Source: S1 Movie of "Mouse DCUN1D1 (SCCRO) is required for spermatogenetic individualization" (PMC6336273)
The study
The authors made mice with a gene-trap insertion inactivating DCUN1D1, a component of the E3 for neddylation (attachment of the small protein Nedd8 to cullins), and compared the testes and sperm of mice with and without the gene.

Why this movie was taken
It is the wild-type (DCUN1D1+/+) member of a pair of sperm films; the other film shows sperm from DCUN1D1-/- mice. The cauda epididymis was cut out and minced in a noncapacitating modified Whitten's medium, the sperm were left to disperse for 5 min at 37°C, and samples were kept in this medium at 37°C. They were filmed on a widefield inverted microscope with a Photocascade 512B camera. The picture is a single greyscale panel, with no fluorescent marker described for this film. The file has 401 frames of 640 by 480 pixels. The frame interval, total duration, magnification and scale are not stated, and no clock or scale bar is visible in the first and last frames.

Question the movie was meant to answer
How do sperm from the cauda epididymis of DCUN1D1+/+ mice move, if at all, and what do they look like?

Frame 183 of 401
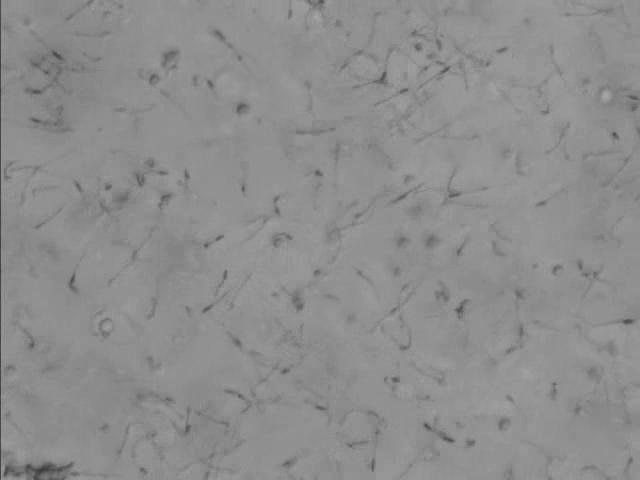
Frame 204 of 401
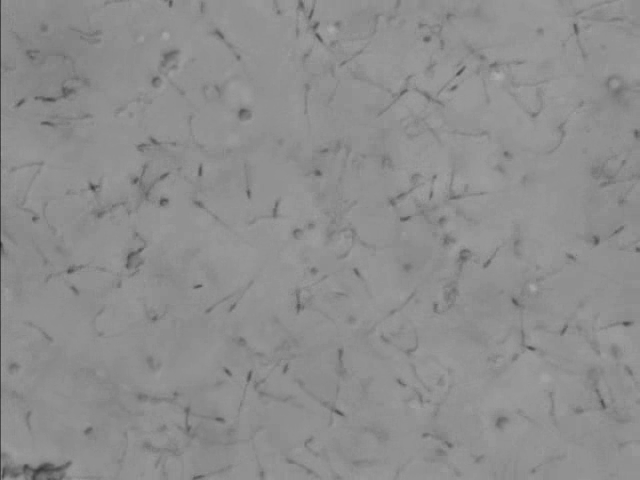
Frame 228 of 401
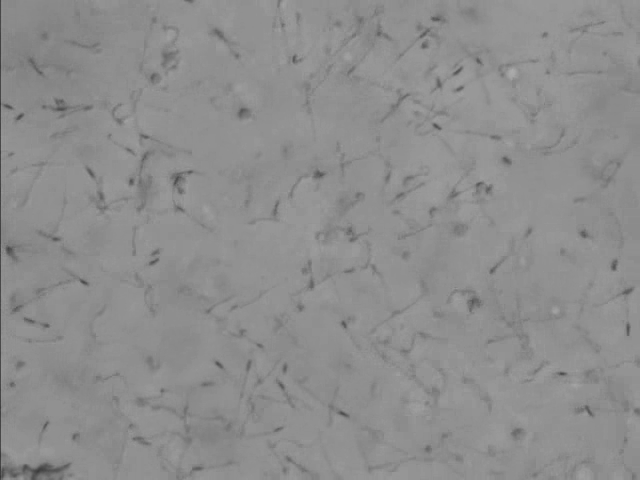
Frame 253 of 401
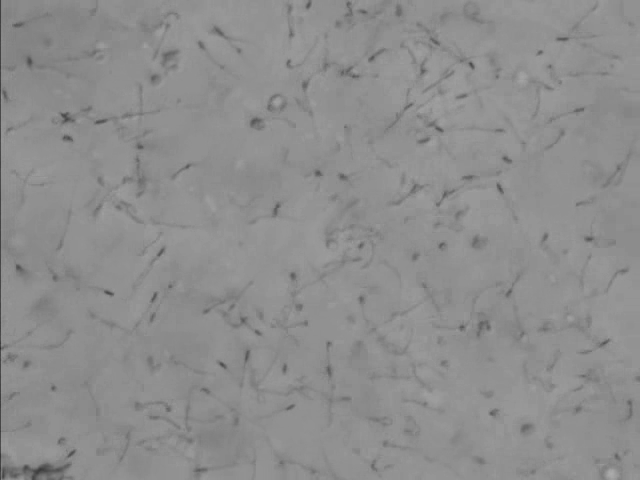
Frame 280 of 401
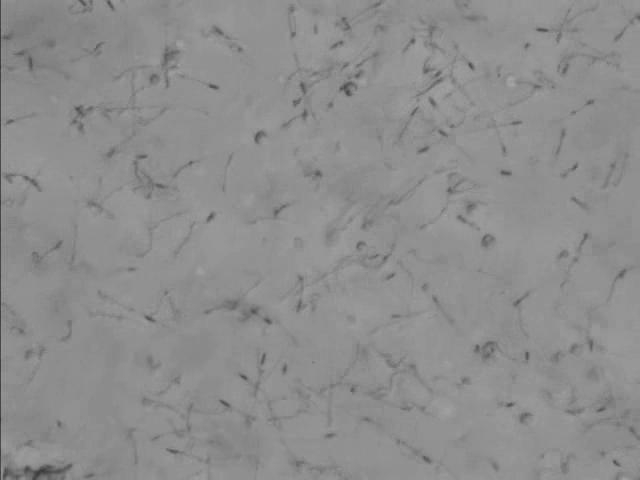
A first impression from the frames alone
A ring-shaped sperm with a rim bead and a noded trailing strand still travels. Seen in frames: one object alternates between ring, hook and narrow outlines. It shows a ring with a long trailing noded strand at frame 241, travels farther than passive bodies, stalls among other sperm and moves off again by frame 401. Inference: the front of the flagellum may be looped around a retained droplet or membrane bag while the distal axoneme still drives the cell. If so, a grossly deformed wild-type sperm keeps useful thrust, so shape and motility scores would disagree for it. A round body pushed by an attached sperm is the main alternative.

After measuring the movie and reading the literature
A swimming sperm carries a round body
One sperm in the wild-type film travels for many frames with a round, bubble-like body at its front; its apparent open ring or hook is mainly the shading of a round body, because a tail-free round body in the same film shows the same hook.

What the film cannot settle comes first: without labels, scale or clock, it cannot show whether the round body is a separate vesicle or cell, or the sperm's own retained cytoplasm. Everything here concerns one object.

The first reader saw one object that switches between ring, hook and narrow shapes, trails a beaded strand, travels far, stalls and moves on. The travelling object is real. It rises into focus near the corner tangle and goes 419 px net in frames 165-283, then stalls, then moves at about 2 px/frame. A round body that it passes moves about 0.13 px/frame. Bead and node stay 21.9 ± 2.0 px apart in 31 chosen frames while the node swings through about 100°. The proposed refuter, independent movement, did not occur.

The proposed anatomy is not supported. An open hook does not require looped tail: a passive, tail-free round body shows the same crescent, open in 14 of 16 frames, against 21 of 38 for the object. The dark side points to the upper left in the object (160°), the passive body (130°) and a vesicle (142°), and in 13 frames does not turn with the strand. The strand's range there is narrow, so this is support rather than proof. Against me, the vesicle is never open (0 of 13). The centre also brightens like a lens out of focus, and the object is a full disc at frame 275.

A head-sized dark bar lies on the far rim in 8 of 38 fitted frames, and in some the strand runs to it. I infer that this is the sperm's head, on or in the round body. A caution: a sperm passing the passive body at frame 320 gives a similar picture. Part of the strand at frame 241 is a stationary neighbour.

So the reader's own main alternative, a sperm carrying a round body, is slightly favoured (about 50%). A hairpin sperm with a swollen droplet, swimming bend-first, is close behind (about 38%); this is known in Odf4-mutant mice, and wild type has a few hairpins. The hollow bead and two lines at frame 242 are unexplained by the first.

Travel alone does not prove thrust, since a vesicle with no visible tail moves about 2 px/frame. The swinging strand is the better evidence.

The passages read call this film normal motility, and Fig 5 shows retained cytoplasm only in knockout sperm. S2 gives no clear match (0 of 1). Mouse sperm are known to attach to other cells. This is a modest curiosity.

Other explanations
1. Hairpin-bent sperm with a large retained droplet or cytoplasmic bag, swimming bend-first (about 38%). FOR: such mouse sperm have a still midpiece, a motile principal piece and go backward, and 6.3% of wild-type sperm in one assay were hairpins; two lines between bead and node at 242; fixed bead-node spacing. AGAINST: the body is far wider than a normal droplet of about 2 µm (with my assumed scale); the node is paler and smaller than a head.
2. The ring itself is looped flagellum (about 5%). FOR: far rim open in 21 of 38 frames, against 0 of 13 for the vesicle. AGAINST: the tail-free passive body is open in 14 of 16; the dark side does not turn with the strand in 13 frames; filled disc and bright centre. The strand range in that test is narrow, so it is supporting, not decisive.
3. Passive body moved by flow and neighbours (about 6%). FOR: a tail-free vesicle moves about 2 px/frame; other sperm touch the object late. AGAINST: a swinging strand at fixed distance over more than 400 px.
4. Splice or drift: not found. Compression limits fine structure.

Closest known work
Nearest: PMC9941515 (opened). Odf4-/- mouse sperm have a hairpin flagellum with a large midpiece droplet, a motile principal piece and backward progress; wild type has 6.3% hairpins and 24.2% abnormal sperm. Same: a misshapen sperm with a cytoplasmic mass that still travels. Left as new: at most, one wild-type example with a body as wide as a free vesicle.
PMC4354980 (opened): free mouse sperm roll and loosely attach to surfaces, other cells and each other. Same: attachment with motility. Different: no round-body load in the passages read.
PMC3551780 (opened): droplets versus excess residual cytoplasm; droplet about 2 µm; swelling and angulation reduce progression in non-human mammals.
PMC9407364, PMC4932553 (abstracts only): bacteria propelling vesicles, an analogy.

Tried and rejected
Aspect-ratio segmentation for edge-on flipping: rejected, since masks lost the faint rim and the passive body itself scored 0.65-0.93. My first shading comparison used the vesicle only; its edge-affected frame 76 was dropped, the passive body added as second control and the bar and strand tests run. Some fits are poor (passive body at 265; passive body at 320 has a neighbour). My earlier statement that a faint rim usually closes the hook was too strong: far-rim contrast is <=5 somewhere in 21 of 38 frames. Normal head-to-node distance and free-sperm speed were not measured (crowding), so thrust cannot be called normal. No scale or frame interval, so no µm/s.

